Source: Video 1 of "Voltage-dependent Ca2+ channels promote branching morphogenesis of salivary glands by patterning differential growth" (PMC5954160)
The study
The authors culture submandibular (salivary) glands from mouse embryos (ICR strain) on floating porous membranes, film them as they develop, and test what L-type voltage-dependent calcium channels do in branching. The gland is an epithelium with rounded buds, surrounded by mesenchyme.

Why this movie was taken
It follows the outline of whole glands over time, as a supplement to bud counts made on still images. Two glands, from embryonic day 13, are shown side by side: left, "Control"; right, "+Nifedipine", a blocker of L-type calcium channels (100 µM according to the methods). The images are greyscale transmitted light (probably phase contrast), with no fluorescent marker. The printed clock runs from 00:00 to 18:00 (hours:minutes) over 88 frames, so about 12 min per frame if evenly spaced. The scale bar has no printed value; the related figure panel gives 100 µm, but it is unsure that this applies to the movie. No structures are labelled in the frames.

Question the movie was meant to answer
How does the shape of the gland epithelium, including its buds, develop over 18 h with and without nifedipine?

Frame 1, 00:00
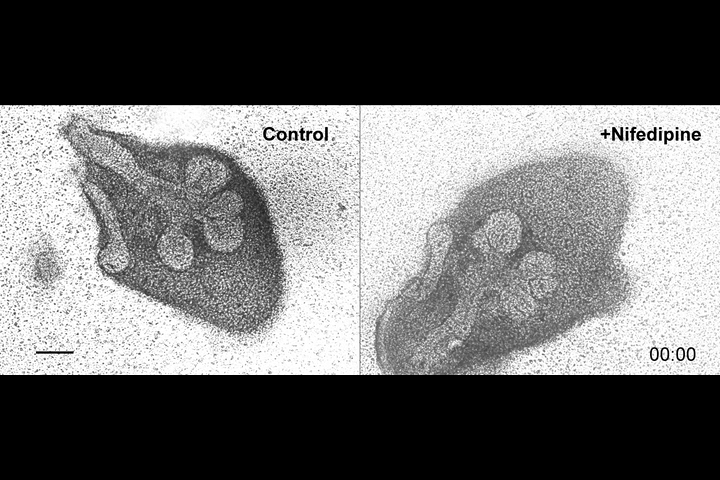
Each explant is a young salivary gland in which an epithelial tree grows into a capsule of mesenchyme. Stalks that will become ducts end in rounded buds, which stand out as pale, smooth-edged bodies because the compact epithelium transmits light differently from the denser-looking mesenchyme.

In other work on this gland, buds enlarge by proliferation and then split. Clefts start as shallow indentations and then progress inward, which takes actomyosin contraction and fibronectin assembly in the cleft (PMC3836695). Mesenchymal growth factors such as FGFs sustain growth. L-type channels admit calcium on depolarization, which could feed into contractility, or into growth signalling such as ERK. Nifedipine tests whether branching needs that entry, though at 100 µM off-target effects are possible, and the drug reaches mesenchyme as well as epithelium.

Both glands have already begun branching. The control carries about four main buds, two of them pressed together across a narrow groove. In the treated gland, the largest bud already has a small side lobe set off by a furrow, and beside it sit a bud with two closely joined lobes and a lower bud. Its furrows therefore predate everything the movie shows. In each gland, a separate stalk along the margin is probably the sublingual rudiment. Bud-free mesenchyme lies ahead of both trees. The starting stages are similar but not identical, so each gland is best compared with its own start.

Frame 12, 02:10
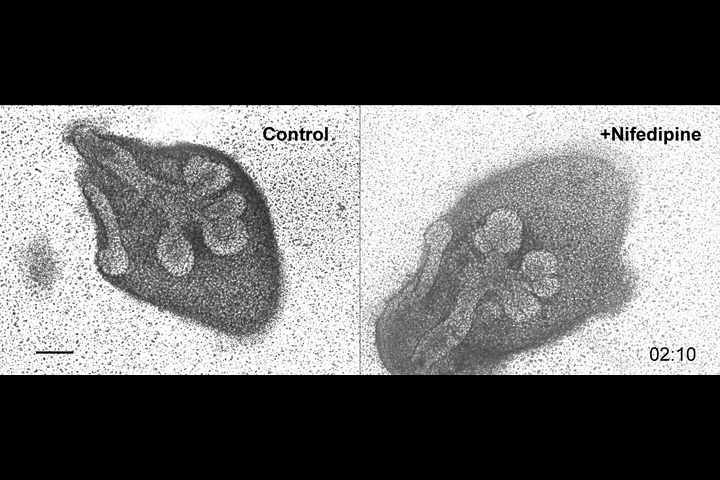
Both glands are deepening clefts they already had, so nifedipine has not visibly halted branching in the first two hours. In the control, the upper bud broadens toward the capsule edge, and the groove between it and its neighbour gradually lengthens into a clear slit reaching back toward the stalk. The small middle bud stretches alongside that slit and stays joined to the larger bud below it.

In the treated gland, the side lobe stays joined to the large bud across its original furrow. The furrow between the two clustered lobes opens into an indentation at their outer edge, and both separate more clearly from the lowest bud. A further small bud becomes distinguishable between the lowest bud and the stalk.

The control's isolated bud and the lower bud of the pair already cover about 15% more area, whereas the treated buds together gain only about 4%. The reshaping under nifedipine therefore probably relies more on matrix wedging, contraction and cell rearrangement than on proliferation. These clefts were started before filming, possibly before the drug acted, or their deepening may need little L-type calcium entry. Later growth and new cleft formation will be more telling.

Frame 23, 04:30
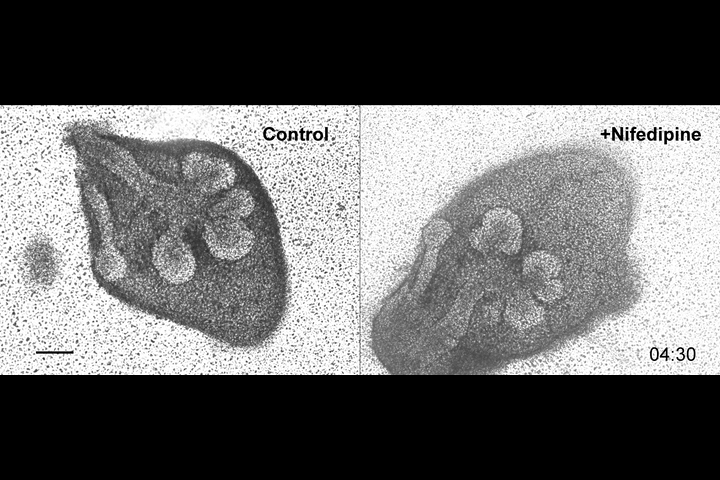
The control buds keep growing as they reshape, while the treated gland mainly deepens its clefts and grows more slowly. The control's isolated bud swells steadily on its narrower neck and stays smooth. Its neighbour also rounds out toward the capsule, and the furrow separating that bud from the middle lobe sharpens. The upper bud widens into an arch with an indentation in its inner side, possibly a new cleft. Proliferation probably contributes to the swelling, although flattening of the tissue could also enlarge the outlines.

Under nifedipine, the large bud gains only slightly in area as a hollow deepens in its inner side, probably where its stalk joins. The outer indentation in the clustered bud cuts further in, leaving two lobes joined at their base. A dark gap now clearly separates the small bud near the stalk from the lowest bud. Since the start, the treated buds have gained about 12% in area, against about 30% for the two largest control buds. Cleft progression therefore continues under the drug. A weaker effect on growth is possible, but the bud stages differ and the interval is too short to separate treatment from variation between glands.

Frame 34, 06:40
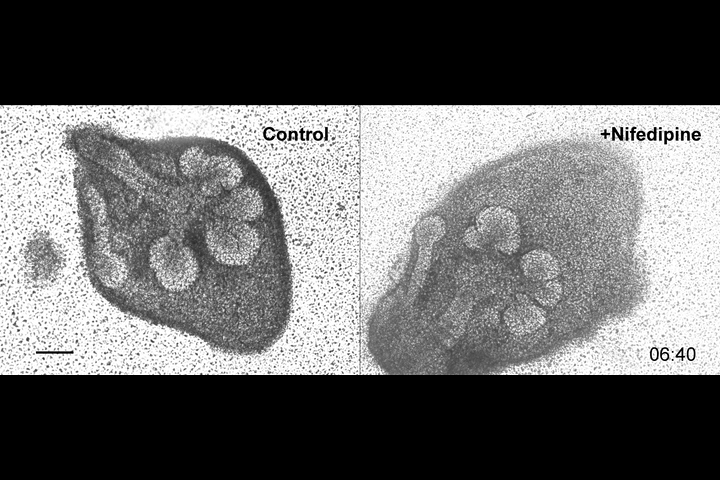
Both glands sharpen earlier furrows, so cleft progression continues under nifedipine more than six hours in. In the control, the upper arch-shaped bud resolves into two rounded lobes as a notch opens in its outer edge and the indentation on its inner side persists, supporting the earlier guess of a new cleft. The isolated bud and the lower bud of the adjacent pair keep broadening. A faint dent in the isolated bud's side may be an incipient cleft, but it is too shallow to be sure.

In the treated gland, the side lobe present from the start rounds up beside the large bud, and a narrow slit now separates the two lobes of the clustered bud. The treated epithelium is still growing, by about a tenth since 04:30 and a quarter since the start, but the two largest control buds have gained about half. Existing lobes are thus being set apart, probably by matrix deposition and cell contraction, with modest growth. This fits a partial growth deficit with cleft deepening spared, but the glands began differently, so drug action remains unproven. The sublingual rudiment keeps a broad, bulbous tip, so growth is not obviously abolished throughout this explant.

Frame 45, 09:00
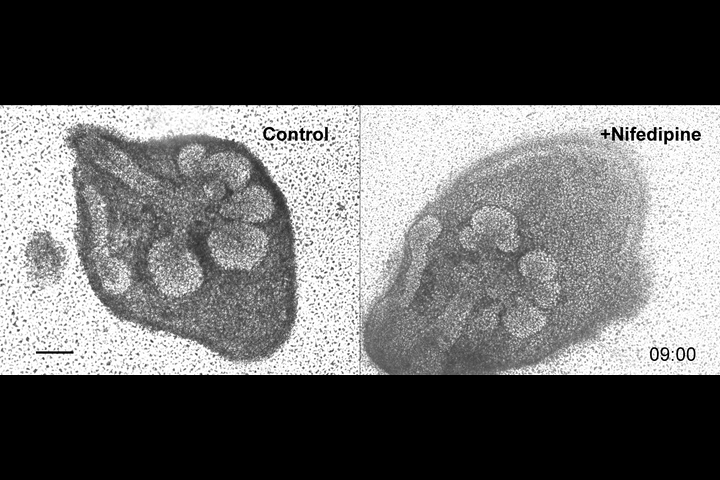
The control epithelium keeps growing while it branches, whereas the nifedipine-treated epithelium has stopped enlarging and only reshapes. In the control, the isolated bud and the lower bud of the pair broaden steadily, each gaining roughly a fifth in area since 06:40. Their neighbour fans toward the capsule as the slit between the pair lengthens, and the upper bud's two lobes round up further apart. A small round lobe separates on the stalkward side, between the upper bud and that neighbour. The isolated bud's faint dent has not become a clear cleft, so growth there is outpacing splitting.

Under nifedipine, the large bud bends into an arch as its inner hollow widens, while total bud area stays level. The slit in the clustered bud is less distinct at the end, but the waist between its lobes remains, so focus is more likely than refusion. The sublingual tip looks less bulbous mainly because the shaft behind it has widened.

Both explants have spread by roughly a quarter to a third since the start, so flattening alone does not explain why only the control buds keep expanding. The contrast fits reduced bud growth, perhaps through weaker proliferation, but cell division is not visible here.

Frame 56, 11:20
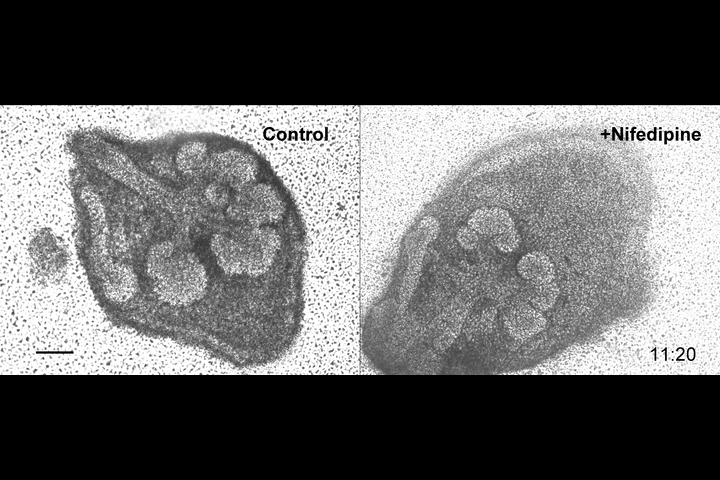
The control epithelium now starts another round of branching on enlarged buds, while the nifedipine-treated epithelium still refines existing lobes without expanding. The lower bud of the control pair widens, and its smooth outer face flattens and becomes scalloped with shallow dents. These are probably early clefts, though none yet cuts deeply. The isolated bud, about twice its starting area, gains a furrow in its flank by about 11:00, which begins to set off a smaller stalkward lobe. The neighbour of the lower bud spreads toward the capsule, and from about 09:40 a slit across it sets off a small inner lobe, next to the round lobe that separated earlier. The inner part of the pair's slit fades, more likely because the buds overlap or leave focus than because they fuse.

Under nifedipine, the small lobe beside the arched bud rounds off behind a sharper constriction, so earlier clefts still progress. The clustered lobes remain joined as a crescent with an indistinct slit, but a pale rim is starting to outline the upper lobe around a darker core. One possibility is that slower bud expansion leaves less epithelium to subdivide, but the glands' different starting stages could also contribute.

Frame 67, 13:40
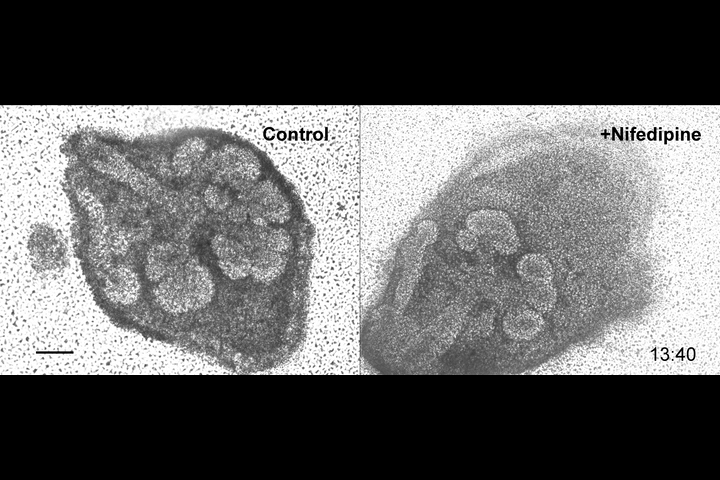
The control gland's enlarged buds are now splitting, so its next round of branching has progressed from surface dents to true clefts. In the lower bud of the pair, one of the shallow dents seen earlier deepens about threefold into a persistent notch between two rounding lobes. In other salivary gland work, some initiated clefts fail or stop while stabilized ones progress, helped by cell-matrix adhesion, contractility and fibronectin assembly (PMC3836695); that selection could be happening here. The isolated bud also splits unequally, as its flank furrow extends inward as a dark seam from about 12:10 and sets off a smaller stalkward lobe. The main lobe keeps its full outline, so growth and clefting now run together. The sublingual tip, bulbous from the start, keeps swelling.

Under nifedipine, the crescent's lobes stay separated by a waist, with a pale rim around most of the upper one, which argues against refusion earlier. The lowest bud rounds up more separately. In both, the core darkens toward the tone of the mesenchyme, which the control buds do not show. Total bud area has not risen since about 07:00. Constriction of existing lobes thus persists, but no comparable new round of clefts appears, consistent with limited epithelial expansion, though starting differences remain.

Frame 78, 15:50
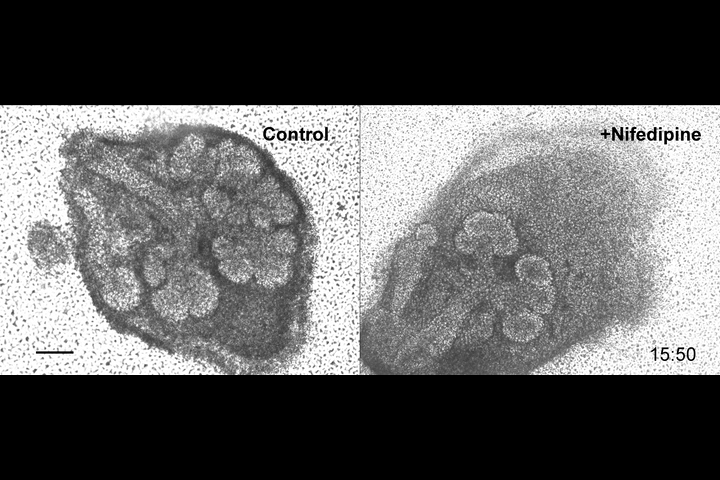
The control's second round of branching now spreads across most of its buds, and several clefts are turning into partitions. In the isolated bud, the flank furrow deepens steadily from about 14:00 until a dark, mesenchyme-like seam separates the smaller lobe from the main one along much of its length, so this cleft is progressing for now. The main lobe widens, then its smooth outer face gains a shallow notch from about 15:00, so the same bud starts a new cleft while the older one deepens. The lower bud of the pair sets off a small rounded lobe at its capsule side and another at its stalkward side, and its neighbour also becomes more lobed.

Under nifedipine, the upper lobe of the crescent is now rimmed almost all round, with a core about as dark as the mesenchyme, and the arched bud's outer edge becomes slightly uneven, possibly an incipient cleft. Yet these buds do not enlarge, and every clear lobe descends from a furrow visible in the first two hours. In other work, cleft initiation and cleft progression are separable steps (PMC3836695). Progression of early clefts evidently survives at 100 µM, while bud expansion, and perhaps initiation of new clefts, lags. Mesenchymal effects or the different starting stages could also explain this.

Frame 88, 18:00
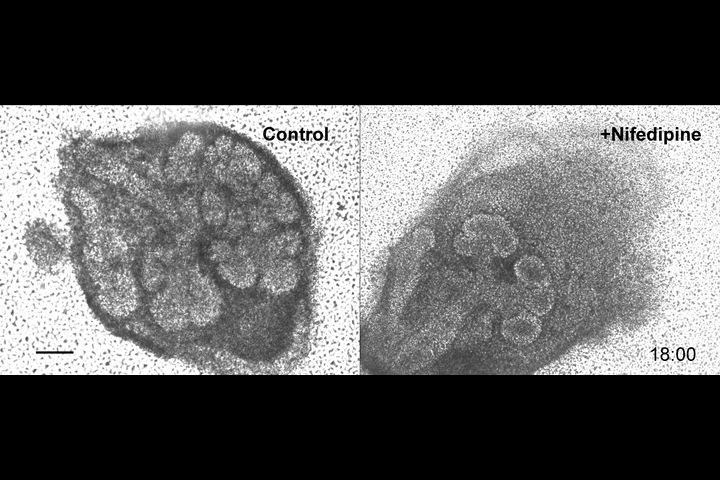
The control gland ends the movie still subdividing its enlarged buds, though not every cleft advances. In the lower bud of the pair, the notch deepens into a dark gap between two rounded lobes. On the stalkward side of the upper buds, the earlier round lobe is now a clearly outlined oval, a second small lobe beside it becomes fully outlined by about 17:00, and one upper lobe gains a notch at the capsule edge. The isolated bud's outer notch stays shallow. The seam behind its smaller lobe blurs after about 17:00 and is only partly visible at the end, so that cleft may have stopped short of a full partition, or left focus.

Under nifedipine, the crescent's upper lobe and the lowest bud remain rounded and isolated, while the arched bud narrows as its inner hollow opens. Their pale rims now surround cores as dark as the mesenchyme. The rims may be the outer columnar cell layer, with a changed interior, or a focus effect. Over 18 h, the control both expanded and multiplied its lobes, whereas the treated epithelium gained only about a fifth in area, all of it early, and added no clear lobe. This fits L-type calcium entry supporting bud growth and new clefts more than cleft deepening, but one gland each, unequal starts and a high dose leave that unproven.

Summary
A salivary gland branches when epithelial buds grow into mesenchyme and clefts divide them. In other work, clefting relies on matrix assembly and actomyosin contraction, while mesenchymal growth factors sustain growth. Both glands began with several buds, and the treated gland already had furrows between most of its lobes. By 04:30 both had deepened furrows, with the two largest control buds about 30% larger and the treated buds about 12%. Treated bud area reached about a quarter above its start by 06:40 and then stopped rising, while the large bud bent into an arch. The control buds kept swelling, roughly doubling by 11:20, and the uppermost split in two. Around 11:00 the control's lower bud became scalloped and its isolated bud gained a flank furrow; by 13:40 both were splitting. By 18:00 many lobes filled much of the control capsule, although some clefts stayed shallow or blurred. The treated lobes became rounder and more separate, with pale rims around darkening cores, and left much mesenchyme unoccupied. Growth probably supplied the control with epithelium for repeated clefting, whereas the treated gland mainly finished partitioning what it had.

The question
The movie answers this partly. It clearly shows how these two outlines develop: the control expands and multiplies its lobes (00:00, 09:00, 13:40, 18:00), whereas the nifedipine-treated epithelium sharpens lobes already marked out at the start, with modest early growth and none after about 07:00. Branching is therefore reduced rather than abolished, and early cleft deepening continues. This is consistent with L-type calcium entry supporting bud expansion and later rounds of branching. Both explants spread by a similar amount over the first 9 h, so flattening alone does not explain the difference. The movie does not establish the mechanism: there is one gland per condition, the starts were unequal, 100 µM may act off target, and calcium and proliferation were not seen. In mouse lung rudiments nifedipine doubled branching (PMC3840017), so a simple general rule is unlikely. Overlapping lobes make late counts uncertain.

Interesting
1. Treated clefts progress with little growth, but no clear new lobe is added (00:00–18:00). In other work, blocking proliferation reduced cleft progression and not initiation (PMC3836695), nearly the reverse, so lost growth alone may not explain this gland; cleft initiation itself may be impaired. Confidence is moderate for the shapes and low for the mechanism, since the clefts predate filming. Test: stage-matched glands, lower doses, a second blocker and washout, with EdU, phospho-ERK and fibronectin imaging.

2. Treated buds develop pale rims around cores that darken from about 11:20 until they match the mesenchyme by 15:50–18:00, while the rim-to-core difference in control buds stays modest. This could reflect an altered outer epithelial layer, core cell death or premature lumen formation, but focus could also explain it. Confidence is moderate for the change in contrast and low for its cause. Test: confocal sections stained for E-cadherin, basement membrane, cleaved caspase-3 and a lumen marker.

3. The presumed sublingual tip roughly doubles in area in the control, whereas its treated counterpart goes from a broad bulb (04:30) to a small round knob on a widened shaft (18:00). A second epithelium may share the bud-growth deficit, perhaps through mesenchyme. Confidence is low, as identity and focus are uncertain. Test: recombine treated and untreated epithelium and mesenchyme, or delete the channel in one tissue.

